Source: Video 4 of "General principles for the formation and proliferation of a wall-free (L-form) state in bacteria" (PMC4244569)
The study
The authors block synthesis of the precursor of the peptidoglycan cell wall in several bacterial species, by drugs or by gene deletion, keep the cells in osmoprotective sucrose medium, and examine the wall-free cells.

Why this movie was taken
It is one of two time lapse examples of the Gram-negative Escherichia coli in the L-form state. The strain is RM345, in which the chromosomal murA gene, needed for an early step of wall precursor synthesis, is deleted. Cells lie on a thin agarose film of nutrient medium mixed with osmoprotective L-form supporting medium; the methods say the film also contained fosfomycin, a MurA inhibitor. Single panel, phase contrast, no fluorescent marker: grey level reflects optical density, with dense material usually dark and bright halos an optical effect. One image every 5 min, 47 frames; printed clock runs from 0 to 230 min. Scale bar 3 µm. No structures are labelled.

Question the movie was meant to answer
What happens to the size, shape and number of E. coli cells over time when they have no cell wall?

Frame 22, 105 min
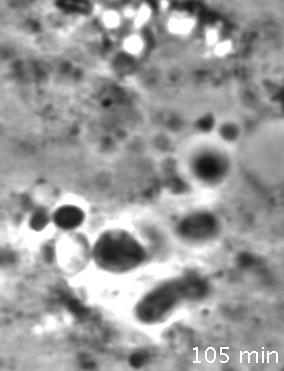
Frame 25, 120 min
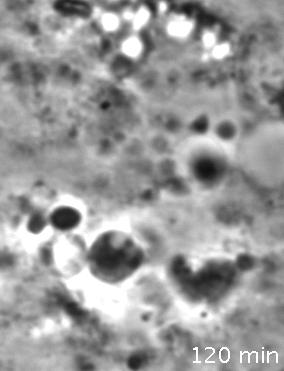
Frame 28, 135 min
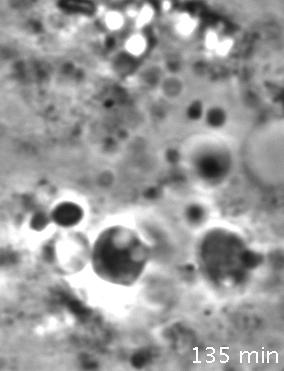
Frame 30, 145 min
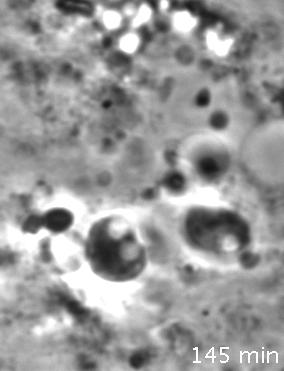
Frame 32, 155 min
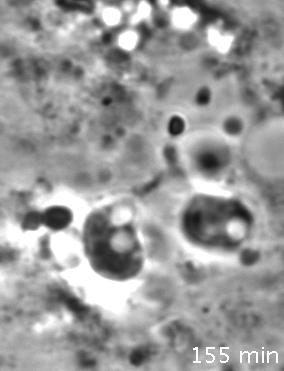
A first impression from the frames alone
Old vacuole-like pockets stay with one division product while the other leaves without them. Frames: the 95-105 min bud lacks the parent's pale pocket, the small 130 min bud shows no pocket, and the arm that separates by 220 min leaves both established pockets in the remaining body. The arm's own bright pocket sits in its newly formed hook. Inference: a narrow neck may exclude a large compartment, so cytoplasm is exported while vacuoles accumulate in the older body. This would be passive asymmetric inheritance, giving vacuole-poor and vacuole-rich lineages that could differ in growth or survival. Only three events, and the pockets were small or not yet visible in the first two.

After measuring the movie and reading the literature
Bubble inheritance in wall-free bacteria looks like chance
In the one split of a wall-free E. coli cell that can be judged, two large internal bubbles stayed behind but the departing part also held a smaller bubble, probably carried from the parent, so this movie does not show that one line of cells is freed of bubbles.

The claim fails its main test first: of three splits, one had established pockets to inherit, and in that one the departing piece was not pocket-free. The growth and survival part could not be tested.

Without a wall, E. coli grows into soft bodies that put out arms and fall apart into unequal pieces. Late in this movie these bodies hold round, pale pockets. The first reader proposed that pockets stay with the old body while the other product leaves without them.

In the first split (95-105 min) the bud is uniformly dark, but so is its parent's interior; the parent's pale patch is an edge notch with no rim, whereas the same test finds strong rims on pockets at 160 and 175 min. In the second (125-135 min) the bud is about a tenth of its parent's area, and the parent shows only faint flecks; its first obvious pocket comes as or after the bud detaches. These two splits say almost nothing.

In the third (210-220 min) two of two large pockets, 2.6-2.8 µm wide, stay in the old body. A third pocket of 1.2-1.3 µm sits nearest the arm side; at 215 min it is gone from there and one of 1.33 µm is in the arm. The simplest reading, an inference, is that the arm carried it. A new fold in the curling arm remains possible, because this pocket shows a rim in only one of four frames.

The old body holds 57-71% of the area, so two pockets would both stay by chance in 0.32-0.50 of such splits. The full pattern, two large staying and one small leaving, has chance 0.14-0.15. That leans towards a size filter, as does a connection of about 1.1-1.9 µm. Against a filter, the smallest pocket, 0.8-0.9 µm, stayed between the large ones. Position explains all four pockets as well as size does. Pockets also lie on both sides of a narrowing in the remaining body at 220-225 min, and in one cell of Video 3, though neither is a completed split.

The passages read and Figures 1 to 4 do not discuss pocket inheritance. The nearest paper opened, on Listeria L-forms, already describes medium-like internal vesicles growing in cells that also bud outward. What remains new is one E. coli split in one movie, compatible with chance. The pockets' nature and any mechanism are untested; many labelled splits would be needed.

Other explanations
1. Size exclusion at the neck, large pockets only, about 0.1. For: retained pockets of 2.6-2.8 µm against a connection of about 1.1-1.9 µm. Against: one event; the smallest pocket stayed; no large pocket is seen stalled at a neck; one frame shows the neck.
2. The arm's pocket formed anew as a fold when the arm curled, about 0.3 as an account of that pocket alone. For: open or unresolved in 3 of 4 frames (44, 46, 47). Against: a pocket of the same size vanished from the parent at that step. If true, the arm left without any old pocket, as the first reader said, but one event would still fit chance.
3. Optical effect: halo in edge notches. Likely for event 1 and early pockets; unlikely for the large late pockets, which are ringed by dark material over many frames.
4. Vacuole-poor and vacuole-rich lineages with different growth or survival, below 0.05. 0 products could be followed soundly: the first bud defocuses; following the second needs a jump of about 51 px between frames 31 and 32, and its thresholded area (0.7-2.9 µm2) shifts with focus and neighbours.

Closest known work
Nearest: PMC5123018 (passages opened). Listeria L-forms form medium-like primary internal vesicles without cytoplasm that grow with the mother, and also bud outward. Same: pale internal compartments plus external progeny. Differs: Gram-positive; inheritance of compartments at a split not described in passages read. What is left as new is only a single E. coli split in which four pockets can be placed.
PMC10963365 (passages opened): wall-free Exiguobacterium, hollow vesicles made by invagination that enlarge and detach; unequal daughters. Differs: species; no partition count in passages read.
PMC7264237 (passages opened): vacuoles increase with spheroplast and protoplast enlargement; cites DNA-free vacuoles in E. coli protoplasts. Differs: no inheritance.
PMC7991099 (passages opened): E. coli L-forms divide at random positions; large periplasm in some conditions. Differs: no pocket inheritance.
PMC3368840 (passages opened): cytoplasm-filled vesicles in Listeria L-forms as progeny. Differs in content and role.
PMC13074047 (passages opened): vacuoles and vesicle-like structures in stable E. coli L-forms.
PMC6336860 (title and opening only): giant vesicles that bud, compatible with encapsulated contents.

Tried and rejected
Tests the claim needs: (a) many splits with established pockets: cannot be run, 1 available; (b) chance against retention: run, retention of both large pockets is 0.32-0.50 by area, so it does not support a rule; (c) size against position: only 4 pockets, and position fits at least as well; (d) later growth or lysis of products: cannot be run soundly; (e) nature of the pockets: no marker.
Rejected on the way: an early threshold segmentation that missed the pockets; black displays from wrong scaling; the rim test for pockets wider than about 2 µm, whose own area passes its cut-off; automatic spot listing in Video 3, which merged with halo, so judged by eye; a 0.27 µm neck reading caused by a pale streak. My earlier estimate that the arm held 40-45% was partly by eye; measured, it is 29-43%.

